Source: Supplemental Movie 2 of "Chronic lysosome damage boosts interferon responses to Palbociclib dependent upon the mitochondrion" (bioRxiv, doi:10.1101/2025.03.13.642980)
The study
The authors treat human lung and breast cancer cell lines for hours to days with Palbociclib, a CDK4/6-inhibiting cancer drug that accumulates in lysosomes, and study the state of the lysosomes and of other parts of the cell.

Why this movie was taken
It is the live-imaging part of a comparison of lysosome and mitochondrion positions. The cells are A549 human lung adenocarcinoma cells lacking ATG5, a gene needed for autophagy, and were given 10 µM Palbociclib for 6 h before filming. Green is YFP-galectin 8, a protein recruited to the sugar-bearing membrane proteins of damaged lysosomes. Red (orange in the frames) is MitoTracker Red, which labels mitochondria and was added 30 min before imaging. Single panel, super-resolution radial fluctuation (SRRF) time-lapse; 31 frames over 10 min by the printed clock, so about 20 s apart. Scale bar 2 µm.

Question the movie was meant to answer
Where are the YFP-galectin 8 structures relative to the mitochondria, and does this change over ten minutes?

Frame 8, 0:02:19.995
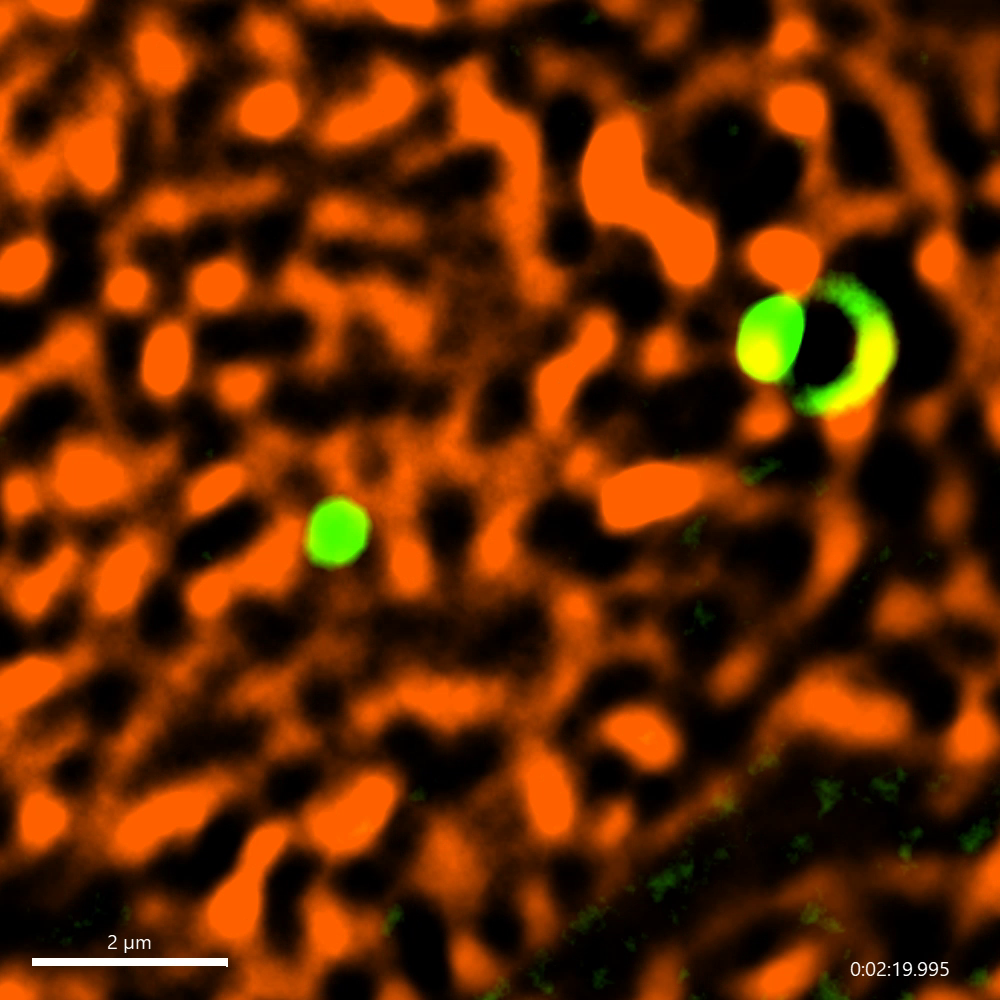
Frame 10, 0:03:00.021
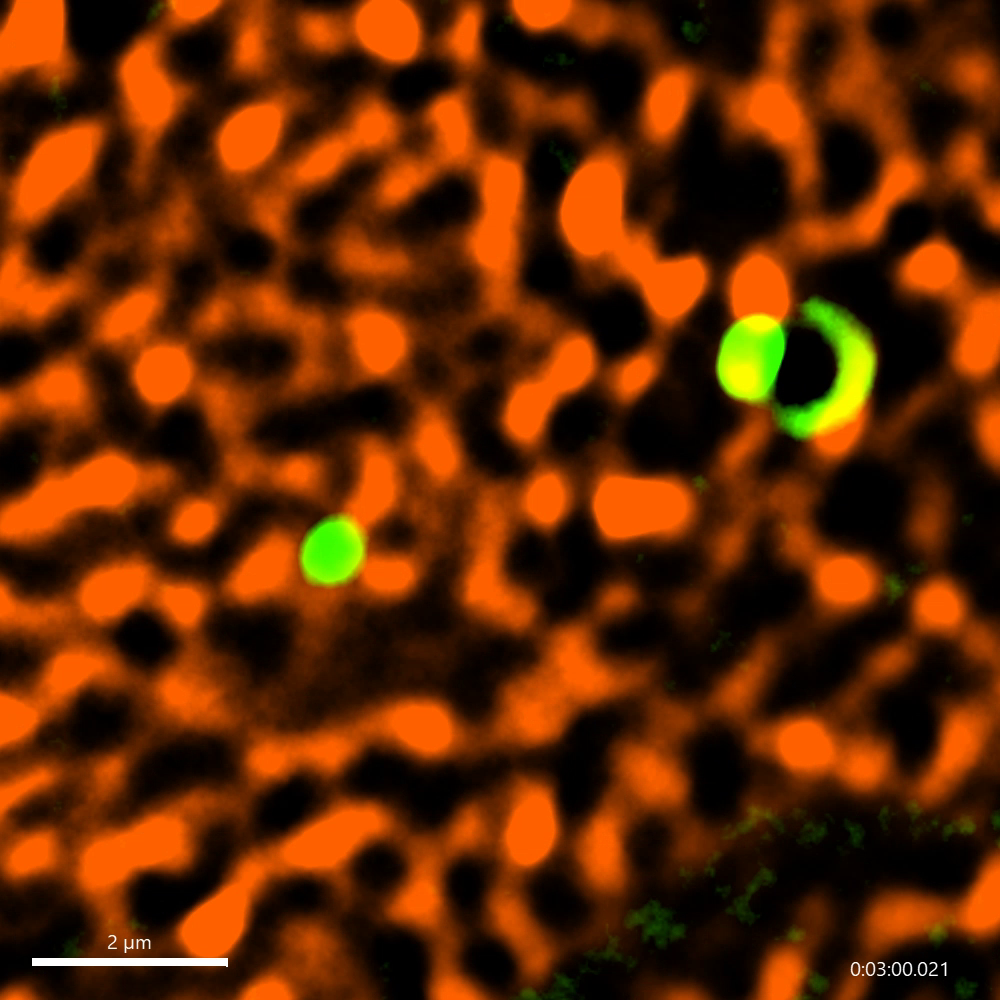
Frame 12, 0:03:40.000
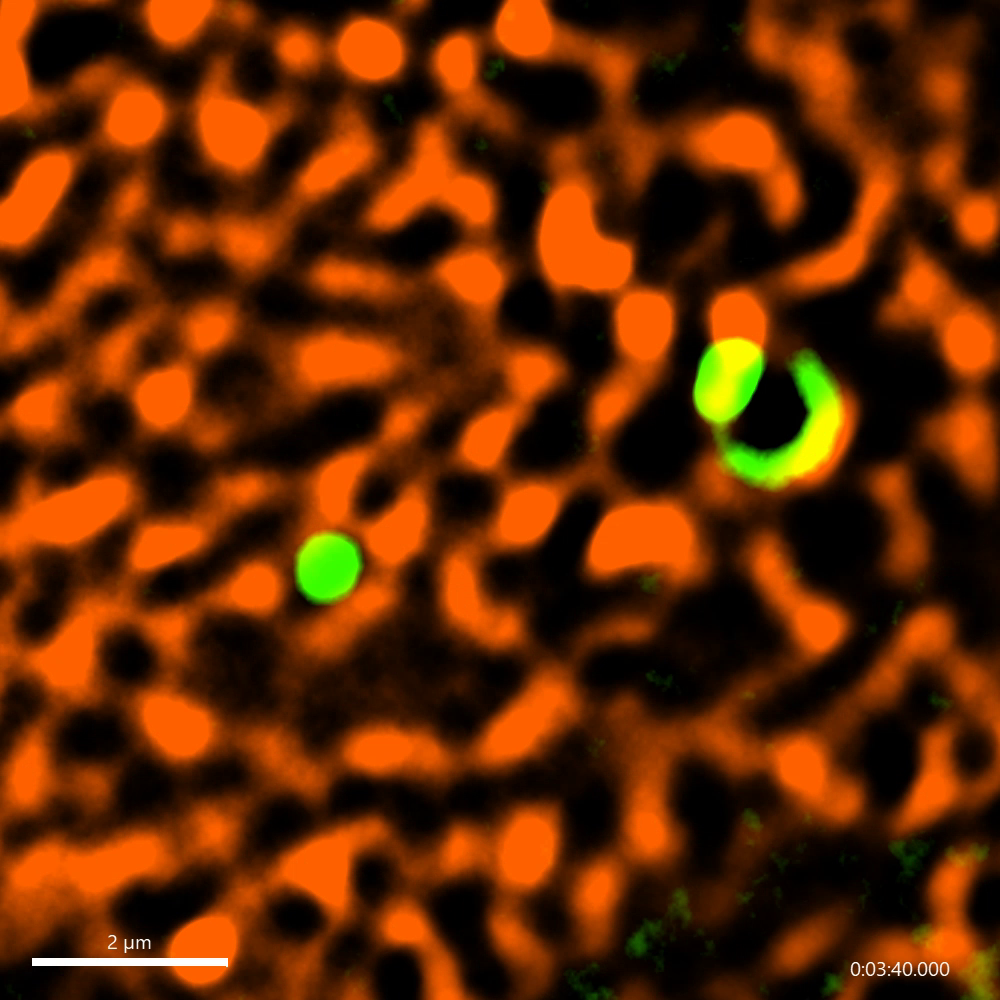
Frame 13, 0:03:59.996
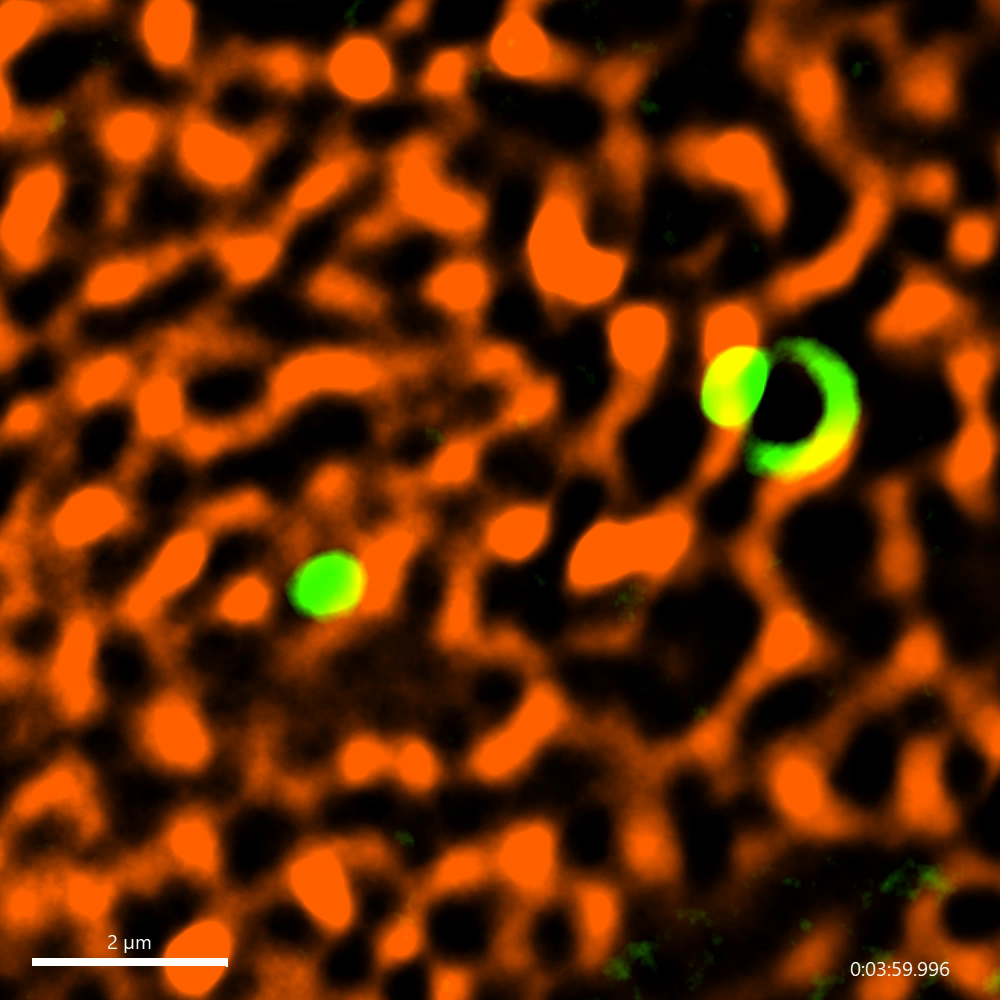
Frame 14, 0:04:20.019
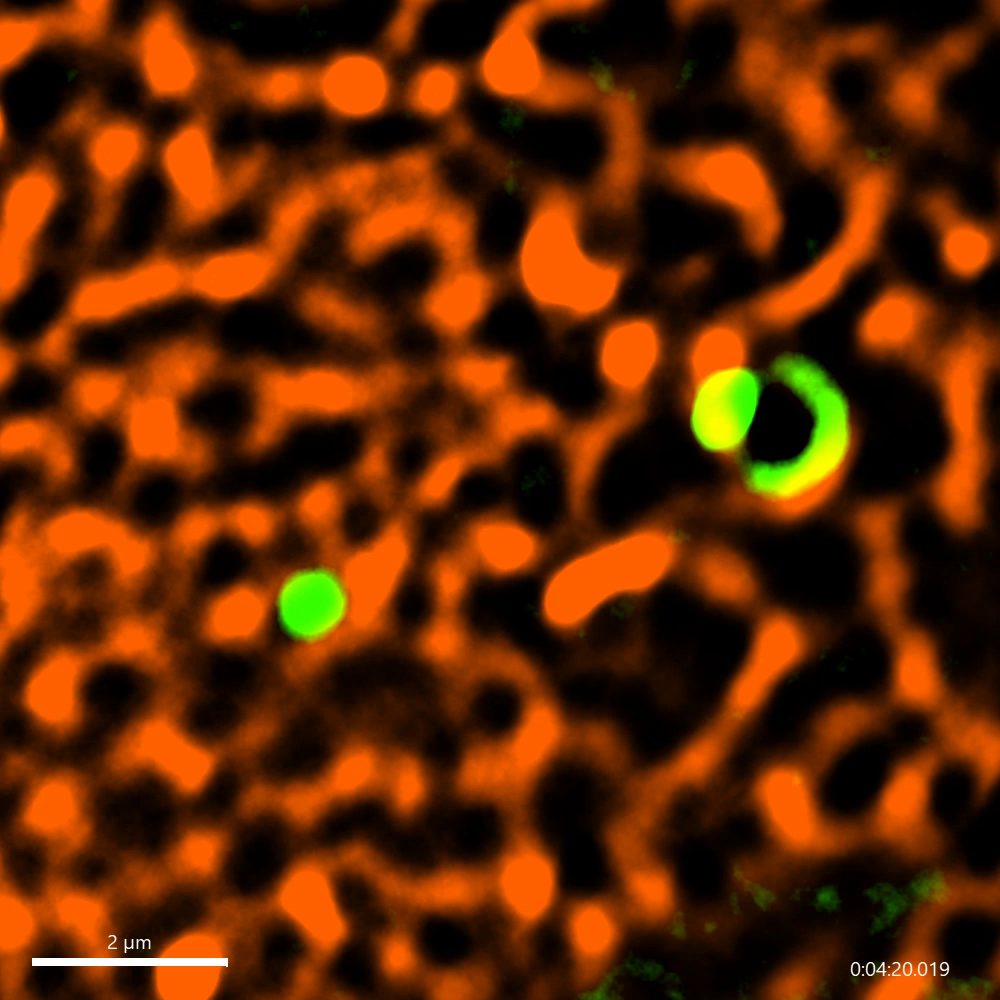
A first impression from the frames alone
MitoTracker signal appears to fill the compact lysosome's outline without continuing outside it. In frames 7-9 a MitoTracker patch sits in the lower half of the compact lysosome, with little or no mitochondrial signal just outside that edge. By frames 12-14 most of the body is MitoTracker-positive up to its own outline, although its outer flank borders a largely unlabelled gap. The far-side body is similarly filled around frame 4. The equally strong central body stays nearly free of MitoTracker, so uniform YFP bleed-through is a poor explanation. A mitochondrion crossing above or below should usually extend past the outline. Guess: some damaged lysosomes hold mitochondrial material delivered without ATG5 (vesicles, direct engulfment or ATG5-independent mitophagy), or the broken lysosome traps dye. Depth overlap and a SRRF interaction between channels remain possible.

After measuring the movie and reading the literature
No evidence of mitochondrial dye sealed in lysosome
In one damaged lysosome the overlapping mitochondrial dye joins dye outside its outline in 11 of 11 frames named, so the movie shows overlap with the mitochondrial network and gives no evidence of sealed-in mitochondrial material, though without depth it cannot rule it out.

What this cannot settle comes first. The movie has no depth, raw channels or YFP-only control, and a sharper test went partly against my reading. When I placed an enclosed patch in the body and kept its real mitochondrial neighbours, blurring joined them and gave a false exit in 11/11 frames if the patch came within about 0.02-0.06 um of the outline, depending on blur; further inside, it did not at 60 nm blur. An exit therefore fails to support containment but does not refute it.

The question is whether a compact galectin 8-positive body in cells lacking ATG5 holds mitochondrial dye that stops at its outline. Real dye signal does overlap the body after correcting the display colour: about 0.4-0.5 of its area in frames 7-9 and 0.7 in frames 12-14. The outer flank is dark, and the central body is nearly dye-free (0.12), so uniform bleed-through is a poor explanation, as the first reader said.

But the stated distinction is not there. At the middle threshold the signal continues beyond the outline in 11 of 11 frames, 7-17; at the strictest, frame 15 closes, and frame 9 in one setting. Red-only images show a beaded chain or tubule along the long axis in several frames. The far-side body also has exits in 3 of 3 frames.

The overlap is also ordinary for so dense a network. Random places are filled as much 29% of the time, with uncorrected P of 0.04-0.05 for fill above surround in three frames. They have exits in 92%, and opposite exits in 40% against 9 of 24 here, so the exits do not prove a crossing tubule either.

In Movie 3, one body overlaps red throughout, with exits in 31 of 31 frames, or 29 of 31 at the strictest threshold. Its galectin signal nearly disappears in frames 11 and 15 while the red remains, so the two vary independently.

I infer that mitochondria lie along, over or under the lysosome (about 0.78). Containment stays possible (about 0.12): the patch partly follows the body from frame 14 to 15, though not from 17 to 18. The cause is untested, and the claim covers one compact body in this movie and one in Movie 3.

The paper shows this body in Fig. 3G and reports persistent association, not containment. The nearest opened paper on engulfment, PMC7616637, already describes ATG5-independent uptake of inner-membrane vesicles by lysosomes. Nothing new remains.

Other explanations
(a) Mitochondrial material inside the lysosome (engulfment, inner-membrane vesicles, ATG5-independent mitophagy): for, fill exceeds surround in frames 10-16, the west flank is dark, and false exits occur with enclosed dye near the rim; against, no closed frame at threshold 100 in 11/11, and the red changes with outside mitochondria. About 0.12, not excluded.
(b) The lysosome traps free dye: against, the central body is nearly empty (0.12) and the patch is bead-like and uneven. About 0.03.
(c) YFP bleed-through or display colour: the green display colour carries about 23% red and gives a uniform grey disc in the red channel, not the bright patch. About 0.01 as main cause.
(d) SRRF artefact as sole cause: the empty central body argues against simple channel crosstalk; beading or merging is plausible. About 0.06. No raw data.

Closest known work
Nearest opened paper for the proposed biology: PMC7616637 (passages). Lysosomes engulf MitoTracker-positive inner-membrane vesicles of about 0.5 um, also without Atg5. Same: MitoTracker overlapping a lysosome without ATG5. Different: there, TOM20-negative vesicles separate from the network; here, signal joined to the network at a galectin 8-positive body. What would be new is engulfment by a ruptured lysosome, which is not shown; nothing is left as new.
Nearest for what is seen: source preprint 10.1101/2025.03.13.642980 (opened), same body and overlap, read as association.
PMC10336010 (opened, passages): mitochondria engulf lysosomes in hypoxia, opposite geometry. PMC4990649 (opened, passages): SRRF makes out-of-focus structures dimmer and more blurred, so depth overlap remains possible. PMC5290275 (search result only): Rab5 endosomes take up mitochondria, Parkin-dependent.

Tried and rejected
An isolated planted patch as positive control (0/11 exits; 0/31 in Movie 3) was too easy; planting with real neighbours gave false exits at 11/11 in 6 of 12 settings, so I no longer treat an exit as refuting containment. Opposite exits as evidence of a crossing tubule: 9/24 against 40% by chance, dropped. Fill above chance: modest. Co-movement of red peaks with the body: mixed. Frame 27 was not segmented and is missing from the series. Red is clipped at 197 inside the body.

